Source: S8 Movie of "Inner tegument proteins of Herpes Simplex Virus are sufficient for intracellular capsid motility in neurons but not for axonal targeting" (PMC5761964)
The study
The authors infect cultured epithelial cells (Vero) and primary sensory neurons from dorsal root ganglia of adult mice with HSV-1, either parental or lacking pUL36 or pUL37 (inner tegument proteins) or pUL20 (a viral membrane protein). They examine capsid assembly, capsid movement and what enters axons.

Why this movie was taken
It is the pUL20-deletion case (HSV1(17+)Lox-CheVP26-ΔUL20) in a set of four neuron movies, one per virus. The cell body of a living neuron is filmed at 37°C between 22 and 31 h after infection, by spinning disk microscopy at 20 images per second. The capsid protein VP26 is tagged with mCherry; the image is inverted, so fluorescence is dark. Left: mCherry-VP26 signal, with a clock in seconds (0.00 to 44.80 s). Right: colored lines are automatically computed tracks of individual capsids; nuclear capsid signal was removed before tracking. The full set of tracks is already drawn in the first frame. About half of the file's frames are repeats. Scale bar 5 µm.

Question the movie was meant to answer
How do capsids move in the neuronal cell body when the virus lacks pUL20?

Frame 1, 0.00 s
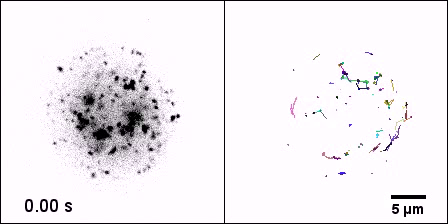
Late in infection, this sensory neuron is both building HSV-1 capsids and handling them in its cytosol. VP26 coats the outer capsid shell, so mCherry-VP26 reports capsids about 125 nm wide, plus unassembled protein. In HSV-1 generally, capsids assemble in the nucleus, cross both nuclear membranes by budding and fusion, and acquire inner tegument, including pUL36 and pUL37, which supports microtubule motor transport. Cytoplasmic membranes then wrap them, a step that normally needs pUL20 with its partner gK. Deleting pUL20 therefore tests whether capsids can still travel in the soma when envelopment is impaired.

The soma, roughly 20 µm across, already holds many capsids: discrete spots surround large, dense accumulations over a diffuse haze. The central accumulations are probably nuclear assembly or storage sites, though no nuclear marker confirms this, and some could be cytoplasmic clusters. Small peripheral spots fit single cytosolic capsids or small groups. The tracks, which summarise the whole recording, include several curved paths of a few micrometres, mostly near the cell edge, among many compact ones. This suggests a mixed population, some capsids transported around the nucleus and others confined. One still image cannot show speed, direction or whether a capsid is enveloped.

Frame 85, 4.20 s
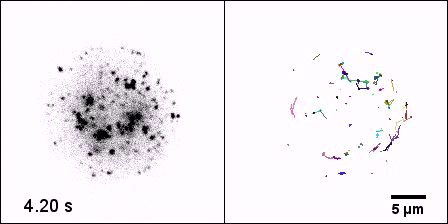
Capsids are already travelling persistently in the pUL20-deleted neuron, although most stay confined. Two VP26 spots, each dim enough to be one capsid or a very small group, make long runs at once. One, in the cytoplasm below and outside the right-hand accumulation, moves obliquely outward and toward the upper part of the cell, about 2.8 µm in 2.6 s, then stops. Another, near the upper right cell edge, covers about 2.7 µm along the edge toward the top in 2.4 s. Both average about 1.1 µm/s and lie near curved summary tracks. Persistence at this speed fits microtubule motors, although a ride on a moving organelle would look the same.

At the right edge, the inner member of a pair moves about 1 µm toward the upper part of the cell by 1.2 s and returns by about 2.8 s, while its outer partner stays fixed, so one capsid or group can reverse within a second or two beside an immobile neighbour. Just outside the right-hand accumulation, a larger group shifts inward by about 0.7 µm near 3.8 s. Near the lower cell edge, a spot holds still for 3 s and then slips only about 0.3 µm.

The dense accumulations and many peripheral spots hold their positions. Nuclear retention, crowding or tethering could explain this, and the label cannot distinguish them.

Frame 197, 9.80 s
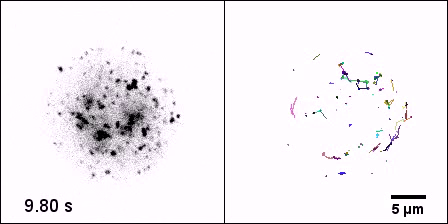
Several capsids now travel through the soma without pUL20, and one reverses in mid-run. The capsid parked outside the right-hand accumulation sets off again at about 5 s, moves about 2.2 µm outward and toward the upper part of the cell by 6.8 s, turns round, and runs back about 3 µm by 8.9 s, ending below its starting point. It is faint on the way back, so its identity there is probable rather than certain. Speeds of about 1.2 and then 1.6 µm/s in opposite directions fit a switch between opposing motors on similar microtubule paths, or an organelle carrying the capsid both ways.

A larger VP26 spot just outside the same accumulation heads toward the lower part of the cell, covering about 2 µm, fastest at roughly 0.8 to 0.9 µm/s between 5.2 and 7 s. On the opposite side of the cell, another capsid leaves its site at 6.3 s and follows the left edge for about 2.3 µm until 9.4 s.

At the right edge, the inner member of the pair again swings about half a micrometre toward the upper part of the cell and back before 6 s, then drifts inward from about 7 s, while its partner remains. Adjacent capsids therefore behave independently. The large accumulations hardly move, consistent with nuclear sites or anchored clusters.

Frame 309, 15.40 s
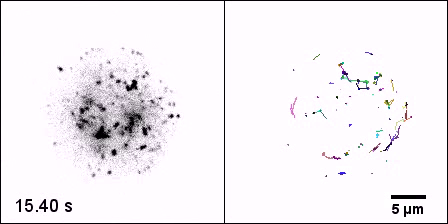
Capsids continue to run in both directions along the cell edge, while most stay confined. At the left edge, the capsid that had stopped there reverses at 10.6 s and dashes about 1.8 µm back in 0.7 s, roughly 2.6 µm/s, dimming as it moves. From about 12.2 s a spot, either that capsid or a neighbour, runs down the same edge for about 2.3 µm. Below the left accumulation, a compact VP26 spot travels about 1.7 µm around the lower side between 12 and 15.4 s, fastest at about 0.7 µm/s before 14 s, near one of the curved summary tracks. Such curved routes fit microtubules bent around the nucleus, although no microtubule is labelled.

At the right edge, a faint spot separates from the moving inner member and travels about 1 µm toward the upper part of the cell between 9.8 and 10.5 s, stopping beside another faint spot. The inner member is therefore probably a group of capsids, perhaps sharing an organelle, from which one can break away. The rest swings back and forth by about 0.5 to 1 µm while the outer partner stays fixed, as opposing motors or a shifting organelle might cause.

The left accumulation gradually becomes paler and more beaded, while the lower one stays dense. Capsids there may be spreading out or leaving the focal plane; uniform bleaching would not explain such a local change.

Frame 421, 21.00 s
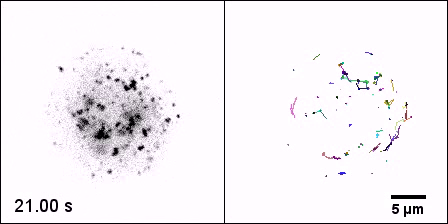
Moving capsids join and leave one another in the pUL20-deleted soma. Between about 16.3 and 16.8 s, a faint VP26 spot at the right edge runs about 1 µm to the inner member of the pair and merges with it. The combined group travels inward and toward the lower part of the cell, covering most of about 1.3 µm by 18.2 s, and then hardly advances until 20 s. There it lengthens and splits: from about 20.5 s a small spot is left behind while the main part heads back toward the edge. The outer partner remains fixed, so movement of the whole cell cannot explain this. Capsids that move together and then part could be held on one organelle that is pulled from both ends, or could be separate capsids using the same microtubules; a loose tether explains it less well.

The capsid travelling round the lower side goes on slowly, reaches the compact cluster below the accumulations at about 19 s and docks against it. This arrival makes the cluster elongated, and it then changes orientation. In all, the capsid has come about 2.4 µm to join other capsids.

A weaker spot near the upper cluster dims at about 18 s and one reappears at nearly the same site by 19 s, probably after capsids moved or changed focus. The large accumulations and most peripheral capsids keep their positions.

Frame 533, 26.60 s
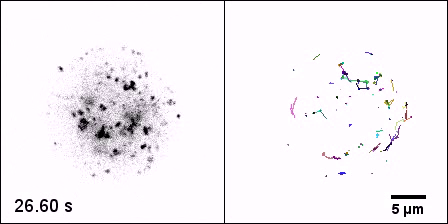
Separated capsids now go different ways, and the fastest runs so far occur without pUL20. The main part of the right-edge group heads back toward the edge and the upper part of the cell, passes inside its stationary partner, and covers about 1.4 µm between 21 and 22.8 s, roughly 0.8 µm/s. It slows by about 24 s and settles beside a weaker VP26 spot, where the two become hard to tell apart. The small spot it left behind waits until 24.3 s, then darts the opposite way, about 1.7 µm in 0.6 s, close to 3 µm/s. It pauses briefly and then creeps another 1.3 µm toward a cluster below the right-hand accumulation.

On the lower side of the cell, another faint capsid drifts into view, pauses, and at 24.6 s bolts along the edge for about 2.4 µm in 1.2 s. Both fast capsids blur or nearly vanish while moving and sharpen on stopping, so such dashes are easy to miss. Speed, persistence and opposite directions fit microtubule motors and weaken the loose-tether idea. Microtubule polarity is unknown, and carriage on small organelles remains possible.

The lower part of the left accumulation becomes denser again relative to the rest of the cell, as rearrangement or focal drift would produce. The compact cluster below the accumulations fades, perhaps by leaving focus, while most other capsids stay confined.

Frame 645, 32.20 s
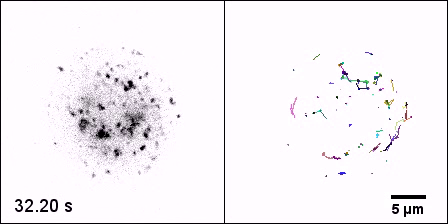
One capsid makes a last fast reversal at the start of this interval, and then transport becomes sparse. The capsid that had crept up to the cluster below the right-hand accumulation turns round at about 26.7 s and runs back about 2.4 µm in roughly a second, ending near a faint spot where it can no longer be followed. The return runs nearly opposite to its earlier dash, so the capsid probably reuses the same or a parallel microtubule with motors of the other polarity, or rides an organelle that does. The capsid that bolted along the lower side now only wanders by about half a micrometre at a time.

The group that made the earlier run at the right edge appears to stay with the weaker spot it met, although the two cannot be told apart. From about 29 s their faint, side-by-side signals sharpen into a closely spaced pair along the edge, which shifts and reorients by less than about half a micrometre. They may share an organelle or microtubule, or simply have come into better focus. The outer partner stays fixed, so travel and arrest occur within a few micrometres of each other.

The compact cluster below the accumulations regains its signal by 27.6 s in nearly the same place, supporting focal drift. Just outside the right-hand accumulation, another cluster lengthens toward the lower part of the cell by 32 s, perhaps as its capsids rotate or separate. The large accumulations still hold their positions.

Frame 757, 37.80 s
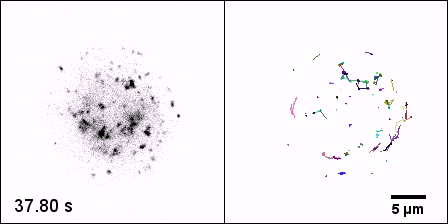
Most of the pUL20-deleted neuron's capsids are still confined, with no long run in this interval. The closely spaced VP26 pair at the right edge merges into a more compact signal by about 34 s, then creeps along the edge toward the lower part of the cell, roughly 0.4 µm in all, while the outer partner stays fixed. That is more than ten times slower than the earlier fast run. It fits motors that oppose each other or are barely engaged, or slow drift of an organelle carrying the capsids.

A clear spot beside the upper cluster vanishes between 35 and 36 s, leaving its neighbour in place. The capsid probably left the focal plane, since no departing spot is seen. The straight-sided summary tracks near there join sites occupied by stationary spots, so some may be linking errors between neighbours rather than transport.

The cluster below the accumulations becomes looser and weaker again, while the large accumulations stay anchored.

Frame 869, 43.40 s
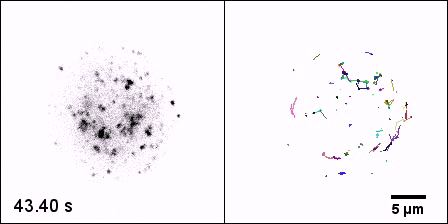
After a quiet spell, a capsid again makes a long run through the pUL20-deleted soma. At about 41.7 s a VP26 spot emerges from the upper cluster and moves steadily toward the right side of the cell, covering about 2.5 µm by 43.4 s, roughly 1.6 µm/s, and closes on a stationary spot. Because it comes out of a dense group, some clustered capsids are not permanently anchored and can still engage motors, or can be carried off on an organelle. Capsids hidden above or below the cluster could also have been its source.

The VP26 spot at the right edge only oscillates. It reverses its earlier creep, moving about 0.7 µm toward the upper part of the cell by 39.6 s, tightens into a denser spot, then drifts most of the way back by 43.4 s, while the outer partner stays fixed. This reversal weakens simple one-way organelle drift; opposing motors or an organelle shifting back and forth fit better.

Below the left accumulation, a faint VP26 haze sharpens gradually into a compact spot between about 39 and 42.5 s, near one end of a curved track. No capsid is seen travelling there, so capsids probably came into focus or gathered locally; new assembly cannot be inferred. The upper cluster shows two clearer lobes, probably through small rotation or rearrangement as well as the departure. The large accumulations and most other capsids remain in place.

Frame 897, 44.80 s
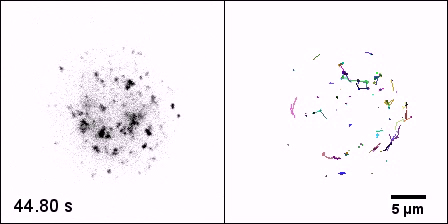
The recording ends with capsids in the pUL20-deleted neuron still making brief, independent moves while most stay confined. The capsid that left the upper cluster reaches the stationary spot at about 43.5 s and stays against it, so the two form a short, elongated pair; as with the cluster on the lower side, a journey ends beside other capsids. The VP26 spot at the right edge keeps moving toward the lower part of the cell, covering about 0.5 µm, mostly by 44.4 s, and so approaching its fixed outer partner. This carries it beyond where its last swing began, which favours weakly engaged or opposing motors, or a shifting organelle, over a fixed short tether.

Below the right-hand accumulation, another capsid or small cluster holds still until about 44.4 s, then shifts roughly 0.3 µm outward and stays there. Such a jump fits a short motor burst or a push from a moving organelle. The large accumulations remain anchored.

Across the movie, repeated persistent runs of about 2 to 3 µm, mostly at 0.7 to 1.6 µm/s and briefly near 3 µm/s, show that loss of pUL20 does not abolish capsid transport in the soma. Inner tegument proteins on unenveloped capsids could explain this, but envelopment is not visible here, and judging whether transport is normal needs the companion movies.

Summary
In HSV-1 infection generally, nuclear capsids reach the cytosol, gain inner tegument that recruits microtubule motors (PMC2900298), and are then enveloped by cytoplasmic membranes, a step needing pUL20 and gK (PMC5105669). In this pUL20-deleted neuron, mCherry-VP26 shows a soma holding many capsids, most of them confined, while the large accumulations stay anchored throughout. Against this background, single spots or small groups make repeated runs of about 2 to 3 µm. Two run at once in the first 2.6 s. Between 5 and 9 s one probably runs out and back outside the right-hand accumulation, a larger spot moves about 2 µm nearby, and another follows the left edge and then dashes back at 10.6 s. From 12 to 19 s a capsid travels about 2.4 µm round the lower side and docks on a cluster. At the right edge a group sheds and gains spots, moves inward, splits at about 20.5 s and returns at about 0.8 µm/s, while the part left behind darts away at nearly 3 µm/s at 24.3 s and reverses at 26.7 s. Transport is sparse from about 28 to 41 s, until a capsid leaves the upper cluster at about 41.7 s and moves about 2.5 µm. Accumulations pale and sharpen locally, probably through rearrangement or focal drift, over a general fading that fits bleaching.

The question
Without pUL20, capsids still move in the neuronal soma. Most stay in place or jiggle, while a minority make short shifts, reversals and persistent runs, mostly at 0.7 to 1.6 µm/s and briefly near 3 µm/s. The best evidence is at 0–2.6, 5–9, 12–19, 24–28 and 41.7–43.5 s, and curved summary tracks around the cell edge support it, though straight-sided tracks near the upper cluster may be linking errors. The companion movies point the same way. The parental virus also gives long curved runs around the soma, whereas capsids lacking pUL36 or pUL37 stay in compact, local tracks and none was found to move more than 2 µm within 3 s. So pUL20 is not essential for motility, unlike the inner tegument proteins. Each condition is one cell over about 45 s, so run frequency and speed cannot be called normal, and the movie does not show whether moving capsids are unenveloped or use microtubules.

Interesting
1. Capsids join and part: a faint spot leaves the right-edge group at about 10 s, another merges with it at 16.5 s, and a third is left behind at about 20.5 s. They may share an organelle or a microtubule. The events are clear, the cause is not. Membrane markers and tagged pUL37 with VP26 would test this.

2. Single capsids reverse and retrace nearly the same route within seconds (5–9, 9–11 and 24–28 s). Dynein and kinesin may compete on one capsid, or an organelle may carry it. Reversal is clear where the spot stays bright and less certain where it dims. EB3 comets would give microtubule polarity, and nocodazole, acute motor inhibition and organelle labels would separate the explanations.

3. Most long runs lie toward the periphery, several curving with the cell edge, and some end beside other capsids. Microtubules may bend around the nucleus, and clusters may be gathering sites. Confidence is low to moderate, because nuclear signal was removed before tracking and dense accumulations hide single capsids. Nuclear and tubulin markers with volumetric imaging would test it.

